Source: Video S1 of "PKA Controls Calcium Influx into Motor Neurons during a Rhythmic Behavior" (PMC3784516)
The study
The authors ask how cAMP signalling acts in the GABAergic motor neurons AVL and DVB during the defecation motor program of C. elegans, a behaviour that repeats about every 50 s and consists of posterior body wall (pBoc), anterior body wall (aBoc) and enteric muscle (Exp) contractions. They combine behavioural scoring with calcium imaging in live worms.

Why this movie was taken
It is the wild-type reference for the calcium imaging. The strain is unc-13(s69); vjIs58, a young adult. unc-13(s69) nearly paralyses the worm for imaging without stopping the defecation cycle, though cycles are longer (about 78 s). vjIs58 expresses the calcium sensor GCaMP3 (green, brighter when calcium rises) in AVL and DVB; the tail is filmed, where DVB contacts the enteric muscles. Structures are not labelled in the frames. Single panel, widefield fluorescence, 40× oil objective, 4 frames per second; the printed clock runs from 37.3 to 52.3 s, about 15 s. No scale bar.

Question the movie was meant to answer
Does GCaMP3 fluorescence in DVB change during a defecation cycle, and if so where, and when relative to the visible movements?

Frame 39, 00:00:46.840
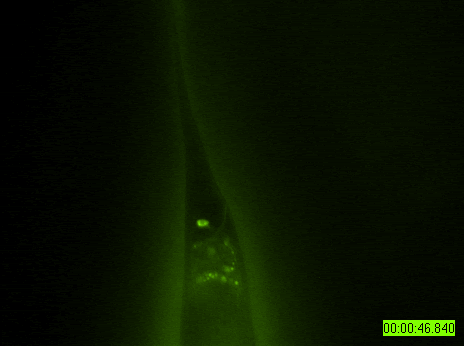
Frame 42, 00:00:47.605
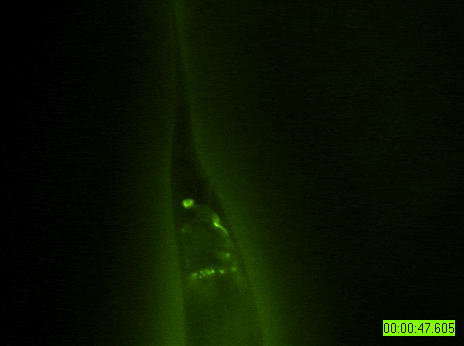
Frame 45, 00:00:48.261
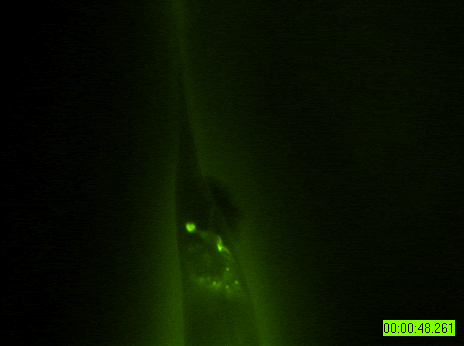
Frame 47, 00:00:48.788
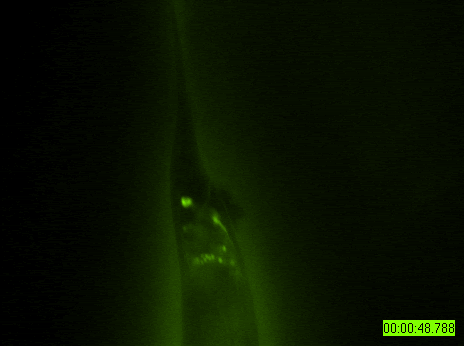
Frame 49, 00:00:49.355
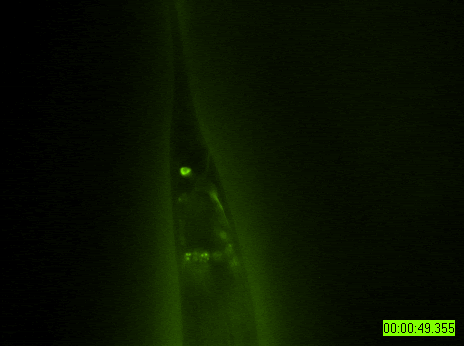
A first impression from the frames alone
The calcium rise is concentrated in one short segment of process, with the thread to the soma and the beads farther forward left dim. Seen: in frame 40 this segment is dim. By frame 42 a bulb and a tapering streak dominate, and frame 43 shows the same footprint rather than a signal spreading outward. The thread between bulb and soma stays faint, the soma brightens only modestly, and the ventral beads farther forward do not light up. Inference: calcium entry or receptor input may be restricted to a neuromuscular domain, so this segment rather than the soma may be where the intestinal signal becomes output. Alternatives: the segment may hold more sensor, or the AVL process, which also carries GCaMP3 and runs ventrally into the tail, may supply part of the signal. One cycle at 4 frames per second cannot show where the rise starts.

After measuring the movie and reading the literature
Worm neuron's calcium spike is strongest near synapses
Just before the worm expels its gut contents, calcium in the tail neuron DVB brightens most where it contacts the gut muscles, but it is not confined there, and the authors already say that it usually starts there and often spreads to the cell body.

The test that would settle this, onset order in wild type, could not be decided: bulb and soma of DVB both begin to rise in frame 42 at 4 frames per second. No DVB-only sensor, ablation or reference-dye movie exists.

In C. elegans the intestine triggers expulsion by exciting two GABA neurons, AVL and DVB. The first reader saw that, just before expulsion, the DVB signal is concentrated in a bulb and short streak beside the rectum, with the thread to the soma and the forward beads dim.

The bright segment is real in this one cycle. The bulb more than doubles between frames 41 and 42 and reaches 134 units against about 30 at rest, while the soma gains about 27% and peaks later. Background is steady. The thread also brightens, from 16 to 24-33, and is visible as a band, but movement alone shifts this reading by several units in aex-2. The process ahead of the streak shows no clear rise. The beads do not respond and look like gut granules, so they are not a test of the axon.

Other movies narrow the claim. In unc-25, which spikes without expelling and moves little, bulb, thread and soma start in the same frame, the forward process gains slightly, and the soma peaks two frames after the bulb. In the nearly still PKA[CA] ectopic spike, two bulbs rise first, then the link and near axon, then soma and far axon; that is 1 of 4 measured spike events that resolves onset order, in a strain with raised PKA and some focus drift. A weak egl-19;unc-2 spike appears in the process; its soma could not be followed through the onset. The aex-2 control shows no spike, partly measured and partly viewed.

So the rise is strongest in the synaptic region but not confined to it. Thickness or sensor content there probably adds to the contrast. Synaptic-region onset is likely, mainly because one movie shows it and the authors report it over many cycles: transients usually initiate in the synaptic region and often spread along the axon to the cell body, with Figure 4A arrowing the spot. Later work placing AVL-DVB coupling at preanal junctions through INX-1 offers a reason but is not tested here. Receptor or channel placement, and AVL's share of the streak, remain untested. The finding is sound in its core, overstated in its confinement, and already in print.

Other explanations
1. Calcium entry confined to one neuromuscular domain (about 15% for ordinary cycles). For: bulb contrast, no clear forward rise in the main movie, weak S9 spike with a flat soma at 29-31 in frames 47-57 while the streak falls. Against: thread, forward process and soma rise in S3, whole process in S6 and S5 (viewed).
2. AVL supplies part of the streak or forward-axon signal (30-40% as partial contributor). For: both sensor lines label both cells; authors saw AVL fire with DVB; AVL-DVB gap junctions sit at the preanal NMJs. Against AVL alone: bulb, thread and DVB soma brighten in continuity in S3. No DVB-only movie exists here; ablation cannot be run.
3. More sensor or greater thickness at the bulb (very likely contributor to contrast). It does not explain the S6 onset order. Needs a reference dye; not available.
4. Movement or focus (under 5% for the bulb spike, but a real contributor to the main-movie thread and forward values). Against it for the spike: S3 spikes without expulsion and with little motion, S6 is nearly still, moving aex-2 shows none.

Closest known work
PMC3784516 (source, opened): same observation, synaptic origin and spread to the soma stated for most wild-type cycles (23 cycles, 11 animals imaged). Nothing is left as new except rough per-compartment numbers.
PMC9120479 (passages opened): AVL and DVB fire synchronous calcium action potentials; AVL spikes propagate to preanal NMJs and drive DVB through INX-1. Same: preanal site of DVB activation. Differs: GCaMP6f, activity measured at somata. It cites Choi et al., which I did not find in the search.
PMC10349088 (passages opened): AVL releases GABA at NMJs at its tip, FLP-22 possibly proximally; related, not DVB calcium.
The source's ref. 23 was not opened; one guessed id was unavailable.

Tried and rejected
Beads as forward axon: rejected; flat in the two movies where they were measured, and look like gut granules. vjIs64 as a DVB-only line: rejected on reading Methods. Splice, display scaling, bleaching: background steady around the spike. Far-axon fractional change in S6: unusable, baseline near zero or negative. S9 soma before frame 43: unusable. S5 viewed, not quantified. Earlier wording of 'process first in 3 of 3' withdrawn: onset order is resolved only in S6.

